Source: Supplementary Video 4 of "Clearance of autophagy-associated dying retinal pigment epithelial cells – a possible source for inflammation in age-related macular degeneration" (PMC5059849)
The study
The authors induce autophagy-associated death in human retinal pigment epithelial (RPE) cells (ARPE-19 line or primary cells from cadaver eyes) by serum withdrawal plus hydrogen peroxide (1 mM, 2 h). They then study how living phagocytes in culture deal with these cells, and test the glucocorticoid triamcinolone.

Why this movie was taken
The text cites it for phagocytes pre-treated with triamcinolone (1 µM, 48 h). Dying RPE cells were stained green (CFDA-SE) and mixed with phagocytes stained red (CMTMR); the time-lapse methods describe human monocyte-derived macrophages. The file has no individual description, so macrophages as phagocytes are likely but not confirmed, and whether the dying cells are ARPE-19 or primary RPE is unsure. Single panel: red and green fluorescence over a PlasDIC transmitted-light image. Methods state one image every 5 min for up to 24 h at 37 °C; the real time covered by these 140 frames is not stated. A scale bar is at lower right; its value is not legible.

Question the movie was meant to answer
How do triamcinolone-treated phagocytes and dying RPE cells behave towards each other over time?

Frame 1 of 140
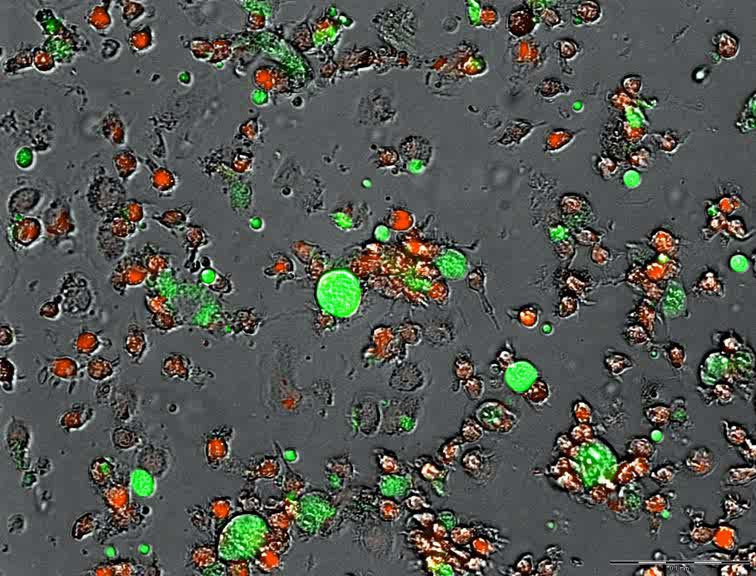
Two human cell populations meet here: dying RPE cells carrying CFDA-SE, which enzymes inside the cell convert to a protein-bound fluorescent label, and CMTMR-labelled phagocytes, probably monocyte-derived macrophages pre-treated with triamcinolone. In the retina, RPE cells are themselves phagocytes that clear shed photoreceptor tips; here they are the prey. Macrophages generally find dying cells by soluble signals, bind exposed phosphatidylserine directly or through bridging proteins, and engulf them by actin-driven membrane extension. In other work, glucocorticoids raise the receptor MerTK and enhance this uptake, so the movie can probe how treated phagocytes seek, hold and dismantle their targets.

Contact is already well under way. Phagocytes crowd around several large, rounded RPE bodies and form a dense cluster between two of them, while many others are still scattered singly, some with spiky or elongated processes suggesting adhesion and migration. The RPE cells are at different stages: bright, smooth bodies still retain labelled protein, whereas dim, granular ones, probably also RPE, may have leaked theirs through damaged membranes. Small CFDA-SE-positive spheres are probably shed fragments. CFDA-SE signal within phagocyte clusters could be ingested material, but cells overlapping in projection would look the same; a single frame cannot separate them.

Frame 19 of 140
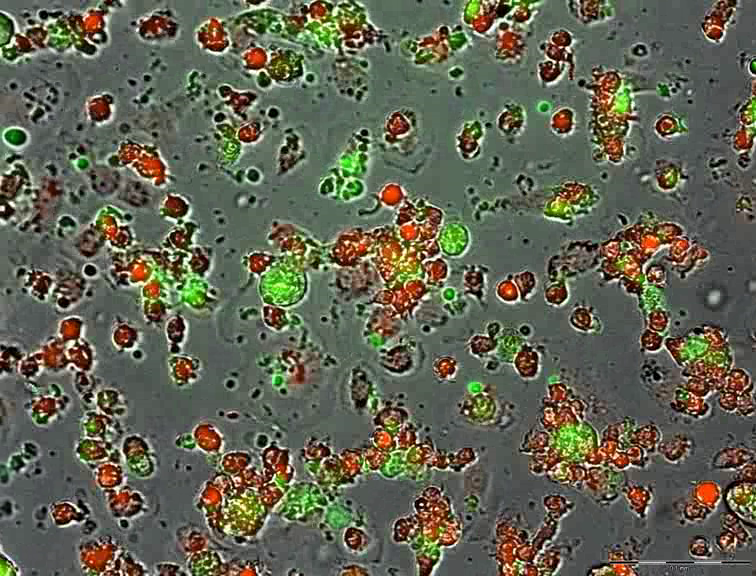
Several dying RPE cells lose their contents almost together while phagocytes hold onto them. The clearest case is the smooth RPE body, about 25 µm wide, gripped by two phagocytes: its CFDA-SE signal falls to roughly half between frames 4 and 5 and it turns granular and somewhat smaller, within about 5 min if frames are 5 min apart. The large body beside the central cluster dims and turns granular over the same few frames but keeps its outline, and two bodies at the lower left empty over roughly the first half hour. Fluorescent material that was very bright at frame 1 covers almost 90% less area by frame 19. A neighbouring RPE body and several small spheres stay bright, so this is not simply a display change. The gripped body's partners stay attached and neither gains a matching CFDA-SE load, so membrane rupture and protein leakage explain the loss better than whole-cell engulfment. The near-synchrony suggests a shared cause, perhaps the earlier oxidant stress or the handling and illumination at the start, rather than separate attacks. The rising CFDA-SE haze could be released protein, though background or contrast drift could mimic it.

Phagocytes meanwhile gather into tighter groups, and those at the lower-left RPE body now cover much of it. Mixed CMTMR and CFDA-SE speckles there suggest nibbling or fragment uptake, but overlap remains possible. Many phagocytes look rounder and less spiky, although a focus shift probably contributes.

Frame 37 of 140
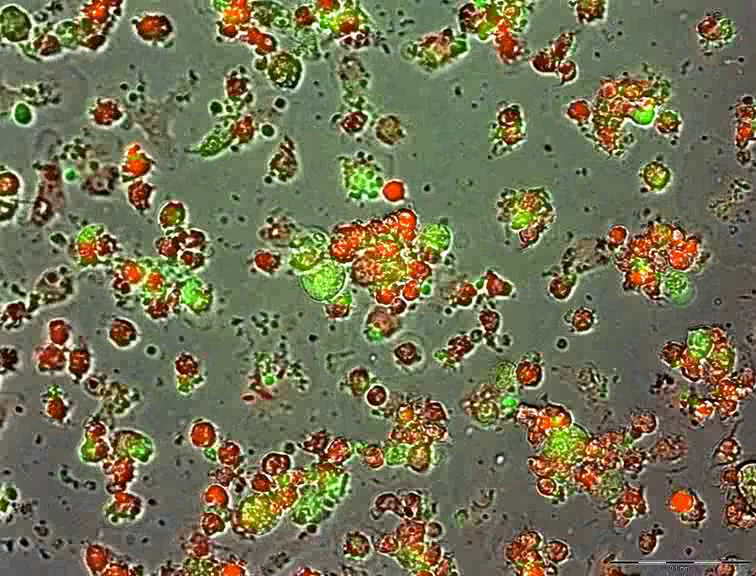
The phagocytes are drawing their targets together more than swallowing them. The ragged central cluster packs into a compact mass, and the large RPE body beside it, separated by a clear gap before, now lies against it. Probably phagocytes adhere to the RPE membrane and to each other and then contract their actin cortex, although active crawling and passive drift could add to this. The arc-shaped cluster on the right likewise closes into a ball.

The RPE membranes are also failing. The body under that right-hand cluster rounds up and, from about frame 25, pushes out a smooth, CFDA-SE-filled bleb on its free side that is still swollen at the end; swelling or detachment of membrane from a weakened cortex would explain it. The body next to the central mass gains a second rounded lobe, either a bleb or a neighbouring cell, and a small phagocyte on its far side comes to carry a CFDA-SE-positive patch, which fits nibbling or a fragment lying against it.

Holding is reversible: of the two phagocytes gripping the small emptied RPE body, one lets go by about frame 33. The other keeps it. In one frame the body almost vanishes behind this phagocyte and is back beside it in the next, so overlap alone can look like uptake. The largest surrounded bodies keep most of their size, which argues against whole-cell engulfment so far.

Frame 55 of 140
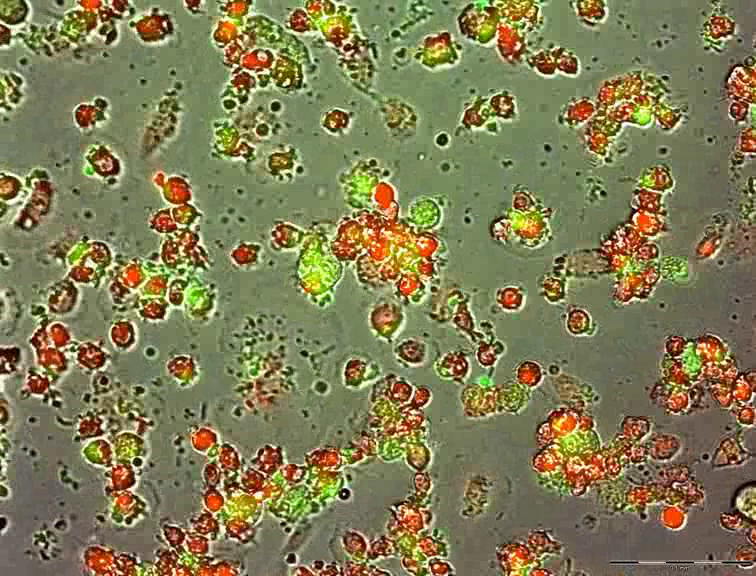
The phagocytes now press in on their targets, and several enclosed RPE bodies lose their smooth outline and shrink. In the cluster at the far right, phagocytes close around a round RPE cell, which becomes narrow and irregular but keeps its CFDA-SE signal; squeezing, piecemeal removal or partial covering could each explain this. A phagocyte moves onto the lower end of the two-lobed body beside the central mass, which becomes smaller and granular with mixed CMTMR and CFDA-SE signal there, so the mixture may be overlap rather than uptake.

The best candidate for fragment uptake is a broad, weakly CMTMR-labelled cell below the central mass, probably a phagocyte. It has carried a compact CFDA-SE-positive piece at its outer edge; between about frames 41 and 48 it rounds up, and the piece is replaced by finer speckles within its outline. Internal break-up would fit, but a piece flattening above or below the cell is not excluded.

The bleb under the right-hand cluster loses its smooth bulge and becomes a smaller granular remnant. It probably deflated, since no phagocyte visibly covers it. That cluster also stretches from a ball into a column, showing that the aggregate can rearrange, probably through crawling and changing adhesions.

Above the central mass, the bright phagocyte that had seemed separate now bridges the mass and the emptied RPE body, enlarging the aggregate. I still see no clear whole-cell engulfment.

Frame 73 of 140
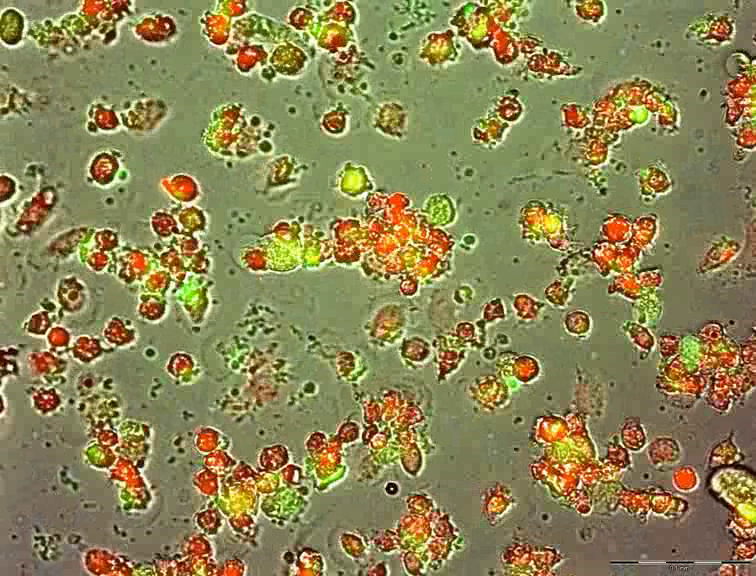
The phagocytes keep pulling on RPE bodies whose membranes still balloon out. The granular RPE remnant beside the right-hand aggregate raises another pale, smooth bleb, visible from about frame 58 to 71 and then gone, so enough membrane survived, or resealed, to swell again. As the aggregate shortens, the remnant is drawn out beneath it and contacts a second phagocyte at its far end, probably through adhesion and traction.

The RPE body left of the central mass raises a large clear bleb too, and ends between a phagocyte on its outer side and the mass. Its mixed signal brightens and later falls, and a phagocyte then shows at its upper edge, so overlap probably made the mixture.

Above the mass, the bright phagocyte withdraws its bridge and joins the aggregate. The granular RPE body it had touched compacts step by step into a smooth, round cell, keeping its CFDA-SE signal while its CMTMR signal climbs well above the local background; an RPE body on the other side of the mass shows no such gain. I see no phagocyte close over it, so transferred dye or membrane, an attached phagocyte fragment or gradual overlap are as likely as uptake.

Elsewhere the lower phagocyte chain splits; its end group comes away with a phagocyte seated in a CFDA-SE-positive crescent, probably a flattened RPE remnant. The ringed RPE body at the right keeps its size and signal.

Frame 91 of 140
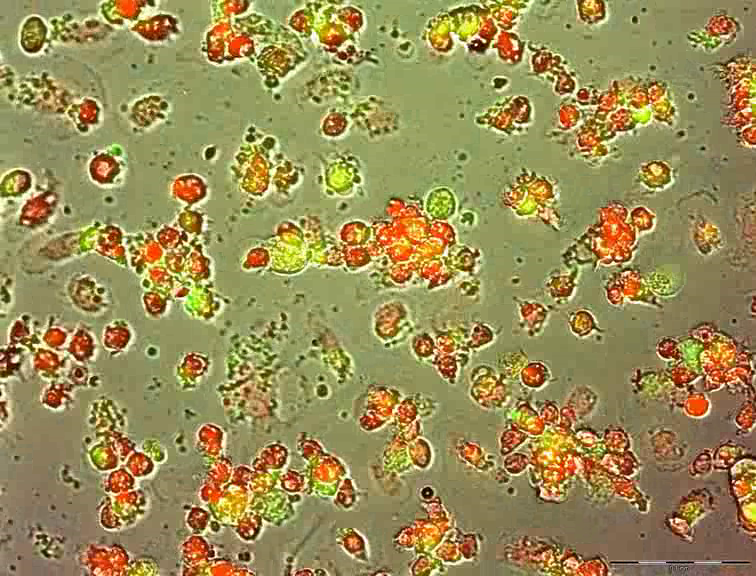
The phagocytes gather more cells and debris while redistributing, rather than clearly finishing, their meal. A small CFDA-SE-filled sphere leaves a cell pair, crosses open medium and ends at the edge of the lower-right aggregate, which also draws in neighbouring phagocytes. Drift probably delivers the sphere and surface adhesion holds it, though internalisation is not visible. A smooth, round CMTMR-positive cell likewise travels about 55 µm in ten frames and comes up against the ringed RPE body's cluster. Without visible processes, it may have drifted there, and could be an unhealthy phagocyte.

The right-hand aggregate divides: the upper phagocytes compact, while a lower group keeps the RPE remnant and the far phagocyte loses contact. The remnant balloons again, so parts of its membrane still hold pressure.

The dual-labelled cell above the central mass moves clear of it and changes from smooth to granular, with small beads around it, while its CMTMR signal slips back a little. A fragmenting RPE cell that has picked up phagocyte label seems more likely than a phagocyte with a finished meal, though adhering debris is possible.

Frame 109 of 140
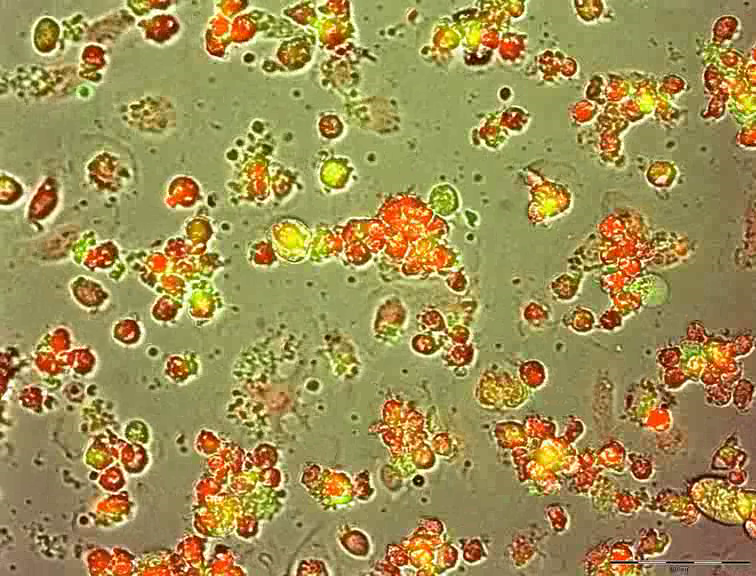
The phagocytes keep remodelling their aggregates, and targets are passed along with them. The right-hand groups that had split rejoin, part briefly and rejoin again, carrying the RPE remnant back to the main cluster. They then contact a dim granular cell nearby and stretch into a column, while the remnant swells into another smooth bleb. The lower-right aggregate instead draws apart: one part packs around a bright dual-labelled core, while the other spreads as a chain toward a large granular body, probably RPE. Changing adhesion and traction could explain both behaviours.

Left of the central mass, the phagocyte that sat on the upper edge of the granular RPE body moves across it. At frame 103 it is still a separate CMTMR-positive cap; from frame 104 its area shows both labels, and by frame 109 a bright dual-labelled core lies within the RPE body's sharp rim. The core is therefore most simply this phagocyte lying over, under or perhaps inside the leaky RPE body, not an RPE cell that has been swallowed.

In the ringed cluster, dual-labelled material comes to cover about half of the RPE body from around frame 100, leaving a smaller CFDA-SE-dominated part; a phagocyte moving over it or piecemeal removal could explain this.

The dual-labelled cell above the mass has become rounder and smoother again, which argues against simple fragmentation. The smooth CMTMR-positive cell shifts about 30 µm away from the ringed cluster beside a granular body, staying round and of similar size.

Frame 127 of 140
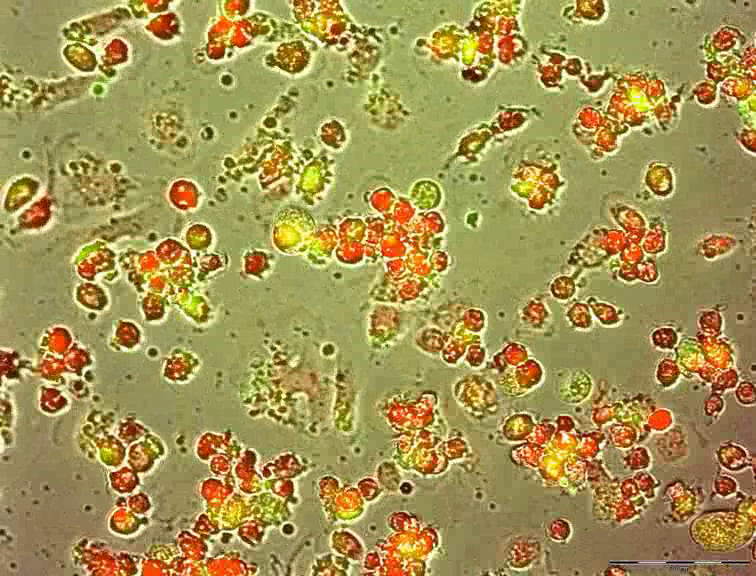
The phagocytes now move their targets apart and sometimes lose them. The phagocyte that has kept the small emptied RPE body since the start swings it away from the large granular cell it had been pressed against. No piece is torn off: the body is the one this phagocyte gripped before it leaked, now about 19 µm across, close to the phagocyte's own width. More phagocytes then join the pair, probably from the right-hand group. One cell holding a target of its own size for about 10 h without enclosing it suggests that binding is intact but engulfment stalls.

The right-hand column breaks again. A lower group carries the blebbing RPE remnant away, and by about frame 119 the remnant lies beside the granular body and the smooth CMTMR-positive cell. It then comes loose and, from frame 124, sits alone as a dim, granular sphere. The lower-right chain also retreats from the large granular RPE body, which stays largely intact.

Left of the central mass, the RPE body balloons into a granular lobe, first on one side of its bright core and then on the other, while its outer phagocyte detaches. The core keeps its own rim and shifts relative to the lobe, as an overlying or enclosed phagocyte would; a swelling RPE membrane argues against completed uptake. The ringed RPE body still persists, with only part of it showing CFDA-SE alone, as its phagocytes loosen.

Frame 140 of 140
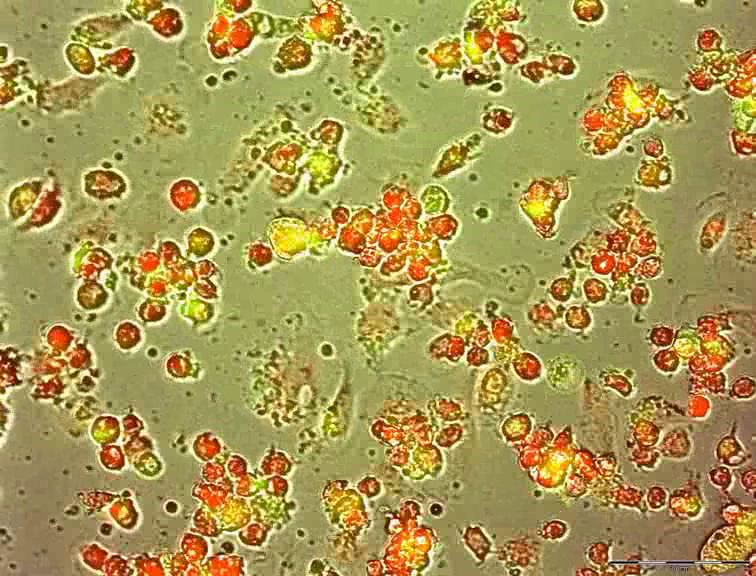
The phagocytes end the movie still regrouping around their targets, with no clear engulfment of a whole RPE cell. The lower-right aggregate again extends a chain toward the large granular RPE body, so its earlier retreat was temporary; changing adhesion and crawling probably drive this cycle. The smooth CMTMR-positive cell shifts about 25 µm in the last few frames to the edge of the ringed RPE cluster. A thin strand beside it suggests tethering, but drift remains possible.

Left of the central mass, the granular lobe subsides and the bright core fills most of the outline, which is only slightly smaller than before, as the outer phagocyte returns and presses against it. Near frame 137 the core again shows its own dark rim at one edge with the granular lobe beside it, so deflation and a shifting overlying phagocyte explain the change better than uptake. The free, dim, granular sphere stays unheld although phagocytes are close, so proximity alone does not ensure capture.

Altogether, these phagocytes bind and rearrange dying cells, while piecemeal uptake remains plausible but unproven. Without untreated phagocytes here, triamcinolone's contribution cannot be judged.

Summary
Dying RPE cells lose their contents while CMTMR-labelled phagocytes, probably macrophages, bind, gather and rearrange them. If frames are 5 min apart, the movie spans about 11.6 h. At frame 1, phagocytes already touch several large CFDA-SE-filled RPE bodies, about 25–31 µm wide, while many others are scattered, some with spiky processes. Within the first seven frames (about 30 min), at least four RPE bodies dim and turn granular almost together, most likely through membrane rupture; one gripped body drops to about half between two frames. By frame 37 (3 h), phagocytes are rounder and packed into compact masses with RPE bodies drawn against them, probably by adhesion and cortical contraction; much of the clustering is in place by frame 19–28. From frames 37 to 91 (3–7.5 h), enclosed bodies shrink or deform, and some bleb repeatedly. From frames 91 to 140, aggregates split, rejoin, carry targets and sometimes lose them. Dual-labelled cores become common. One of them, left of the central mass, forms as a phagocyte moves across a leaky RPE body, so overlap explains at least part of this, and the background rises in both labels. I saw no clear engulfment of a whole large RPE cell.

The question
The movie answers this partly. Phagocytes labelled as the treated population contact dying RPE cells, cluster around them (frames 1–37), and hold, move and release them (frames 73–140). The RPE cells respond passively: they leak, bleb, deform and shrink, with no visible directed movement of their own. Attraction over distance is not established, because many contacts predate frame 1 and drift can bring cells together. Uptake is also unresolved. The best candidate is small: one weakly labelled cell, probably a phagocyte, carries a compact CFDA-SE-positive piece that becomes speckles within its outline (frames 41–48). Larger dual-labelled bodies fit overlap, label transfer or compaction as well as ingestion. The early loss of CFDA-SE signal also occurs in another movie of the same study, whose conditions I could not confirm, so it should not be credited to these phagocytes. Without an identified untreated comparison, the movie cannot show whether triamcinolone changed any of this; in other work, dexamethasone raised MerTK and enhanced uptake by human macrophages [PMC3123306].

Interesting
First, one emptied, granular RPE remnant raises smooth blebs repeatedly (frames 37, 60–71, 91, 109). Its membrane may reseal, or leak slowly enough to hold pressure. The ballooning is clear, but the cause is uncertain. Sequential membrane-impermeant dyes, with osmotic changes or blocked ESCRT-III repair, would test it.

Second, phagocyte groups split and rejoin while carrying targets (right-hand group, frames 73–127). Collective traction could break up prey too large for one cell. I am confident of the rearrangement, but not of its function. Single-cell tracking with integrin, ROCK or actin inhibitors could test it.

Third, binding and engulfment come apart. One phagocyte keeps the same emptied RPE body from frame 1 to at least frame 127 (about 10 h) without enclosing it, although the two are of similar size by then, whereas the blebbing remnant, long held by a group, is probably lost after frame 119 and stays free near phagocytes to the end. Too little phosphatidylserine or other surface signal, prey size or leaked contents could stall the phagocytic cup; confidence in the holding is high, in the cause low. Annexin V imaging, MerTK blockade and a pH-sensitive target dye with confocal sections would separate binding from uptake.

